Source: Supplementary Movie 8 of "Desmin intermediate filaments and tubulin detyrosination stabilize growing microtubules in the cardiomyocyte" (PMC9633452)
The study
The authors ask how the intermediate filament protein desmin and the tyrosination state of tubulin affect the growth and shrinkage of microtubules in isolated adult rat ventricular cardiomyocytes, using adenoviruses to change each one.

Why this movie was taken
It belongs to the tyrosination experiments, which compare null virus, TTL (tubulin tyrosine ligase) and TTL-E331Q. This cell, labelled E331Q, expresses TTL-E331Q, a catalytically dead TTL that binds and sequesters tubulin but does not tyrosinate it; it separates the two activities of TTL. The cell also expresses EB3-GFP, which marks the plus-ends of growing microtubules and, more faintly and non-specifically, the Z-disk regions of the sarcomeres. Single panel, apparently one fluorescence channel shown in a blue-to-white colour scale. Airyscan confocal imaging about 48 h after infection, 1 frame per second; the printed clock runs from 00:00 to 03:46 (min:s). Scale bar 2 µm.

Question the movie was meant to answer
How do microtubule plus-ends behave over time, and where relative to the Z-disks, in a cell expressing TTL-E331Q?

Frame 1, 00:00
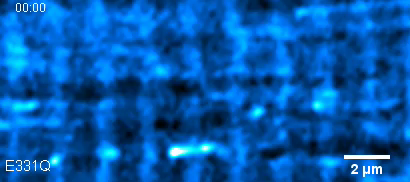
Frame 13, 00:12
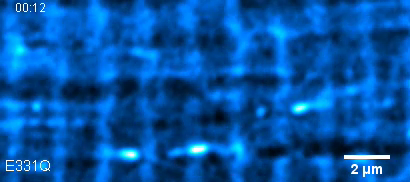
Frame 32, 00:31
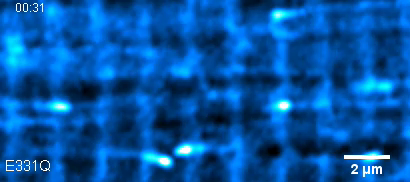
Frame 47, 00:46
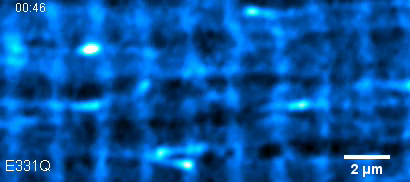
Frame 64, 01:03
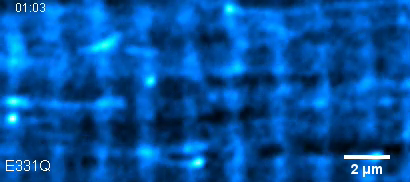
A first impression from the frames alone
A long-lived EB3 hotspot at one Z-disk that outlasts individual growth events. Seen: this site carries EB3-GFP in nearly every sampled frame. It begins inside the near-sarcomere-long streak, keeps a short slanting patch from about 00:51 to 02:32 with little net movement, becomes the brightest focus at about 02:41, and is again an approximately 1 µm streak at 03:13, close to where the opening streak lay. Parts of that late streak stay lit to about 03:39 with little advance. Known: EB proteins normally leave maturing lattice within seconds, so a patch lasting over a minute is hard to explain with one simple growing end. Inference: possibilities are a bundle with several ends in turn, an anchored end repeatedly adding tubulin, a lattice-repair site, or a local nucleation site near the Z-disk. Non-specific Z-disk signal is a weaker explanation because the patch is lengthwise, much brighter than the band, and fluctuates.

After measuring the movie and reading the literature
Microtubules restart repeatedly from one Z-disk patch
One spot in one heart cell stays lit for the whole movie, but the steady glow is no brighter than some quiet Z-disk spots and is probably a short resting piece of microtubule on Z-disk background, from which bright growing tips set off five times, much as the paper describes for Z-disks in general.

Tests that would decide the cause (a tubulin channel, bleaching, nucleator markers, a z-stack) cannot be run here, and two tests I could run came out against a special hotspot. At least 12 comet-free Z-disk spots in this cell are nearly as bright as the quiet patch, and with a threshold ranked within each movie other movies have sites occupied about as often.

The observation itself holds: this one site stays at 1.80 or more times the frame median in 227 of 227 frames, against about 1.1 for its Z-band median. Its light has two parts. From frame 60 to 134 no comet exceeds the cut, and the patch stays in place with the level and variability of the next Z-disk where lattice crosses it. Persistence for over a minute therefore need not mean a growing end. Brightness alone does not show lattice either; shape is better evidence. The patch is longer along the fibre, like other spots on comet tracks, while most comet-free spots are longer across it, with exceptions. Its level creeps up and has small peaks, so dim tips cannot be ruled out.

The second part is moving tips. Of 7 segments, 5 go left, 1 is stationary and 1 drifts right by 3 px; the leftward ones move at 0.013-0.036 um/s, where 22 of 23 other measured comets run at 0.041 or faster. After drift correction the right edge stays at 206.5 +/- 1.5 px while the left edge ranges over 140-183 px. Lattice further left on the track visibly retracts and regrows, and the late streak collapses to the patch by frame 221. Rightward tips nearby belong to a separate lower track.

Comet occupancy is 109 of 227 frames, against 44 at the best site outside the fork, but from 5 slow bouts; the lower track has 8. Shuffled, P is 0.001 over all sites and 0.03 over active sites, after choosing the site. Repeated bouts at one spot are clear in 1 of 4 other EB3 movies.

The paper already reports Z-disk initiation, pausing and rescue, and suggests Golgi outposts and lattice repair. Growth recurring from static points is known in skeletal muscle (PMC6759837). I favour a short stable stub with slow, restarting plus-ends, at about 55%; Z-disk background with ordinary visits, nucleation and focal-plane exit remain. Cause is inferred, the claim covers one site in one cell, and nothing here shows an effect of TTL-E331Q.

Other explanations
1. Z-disk background alone for the quiet patch, with passing or rescued ends for the bright episodes, about 20%. For: at least 12 comet-free Z-disk spots are nearly as bright. Against: lengthwise shape, near-fixed right edge off the band.
2. Local nucleation or anchoring (Golgi outpost), about 12%. For: near-fixed right edge, starts near x 198-205, leftward tips. Against: no marker; starts at x 183-190 lie within the patch.
3. Microtubules tilting into the focal plane near x 206, about 9%. For: fixed edge. Against: starts inside the patch. Untestable in one plane.
4. Lattice repair, about 3%. No positive evidence; bright episodes are moving tips.
5. Immobile aggregate, about 1%. The patch lengthens and shortens.
One anchored end continuously adding tubulin is disfavoured by the 74-frame gap, subject to dim tips.
Chance visits cut across these: shuffling 79 bouts gives P 0.001 over 96 Z-disk sites but 0.03 over the 39 that ever had a comet, for a site chosen after looking and with non-independent bouts. The site has only 5 bouts, fewer than the lower track's 8; its occupancy is high because tips are slow. Chance plus Z-disk pausing is not excluded.

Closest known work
Nearest opened: PMC9633452, same cell type and probe, Z-disk pausing, rescue and initiation; events are pooled, with no per-site recurrence or lifetime.
PMC6759837, Oddoux 2019 (passages opened): in skeletal muscle fibres, static organizing points at Golgi elements from which microtubules grow periodically in a few directions, and successive production along one line. Differs: skeletal muscle, with Golgi elements studied. Oddoux 2013, which it summarises, was not opened (the guessed id PMC3812964 was not available).
Abstracts only: PMC7280784, PMC3260198, PMC13229199 on repair, GTP-like islands, rescue and EB1.
What is left as new: a per-site description of one long-lived patch with recurrent tips in one cardiomyocite; no new mechanism.

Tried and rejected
Duplicate frames: none. Bleaching: frame-median normalised. Drift: corrected in a check (about -2.4 to +2.7 px in x); the fixed right edge survives. Intensity is the RGB sum of a coloured, display-scaled movie, so tip brightness is compressed. Scale bar gave false 1.0 occupancies in a check and was excluded in a check. Edges before frame 16 merge with a neighbouring band and were dropped; left-edge values of 165 in a check are clipped by the window. Tracker starts (5 in the best windows of main, Scram and Des KD) include fragments, so were not used as events. Brightness matching as proof of lattice: dropped, since comet-free spots match too. Cross-movie uniqueness: dropped, since it fails with a ranked threshold.

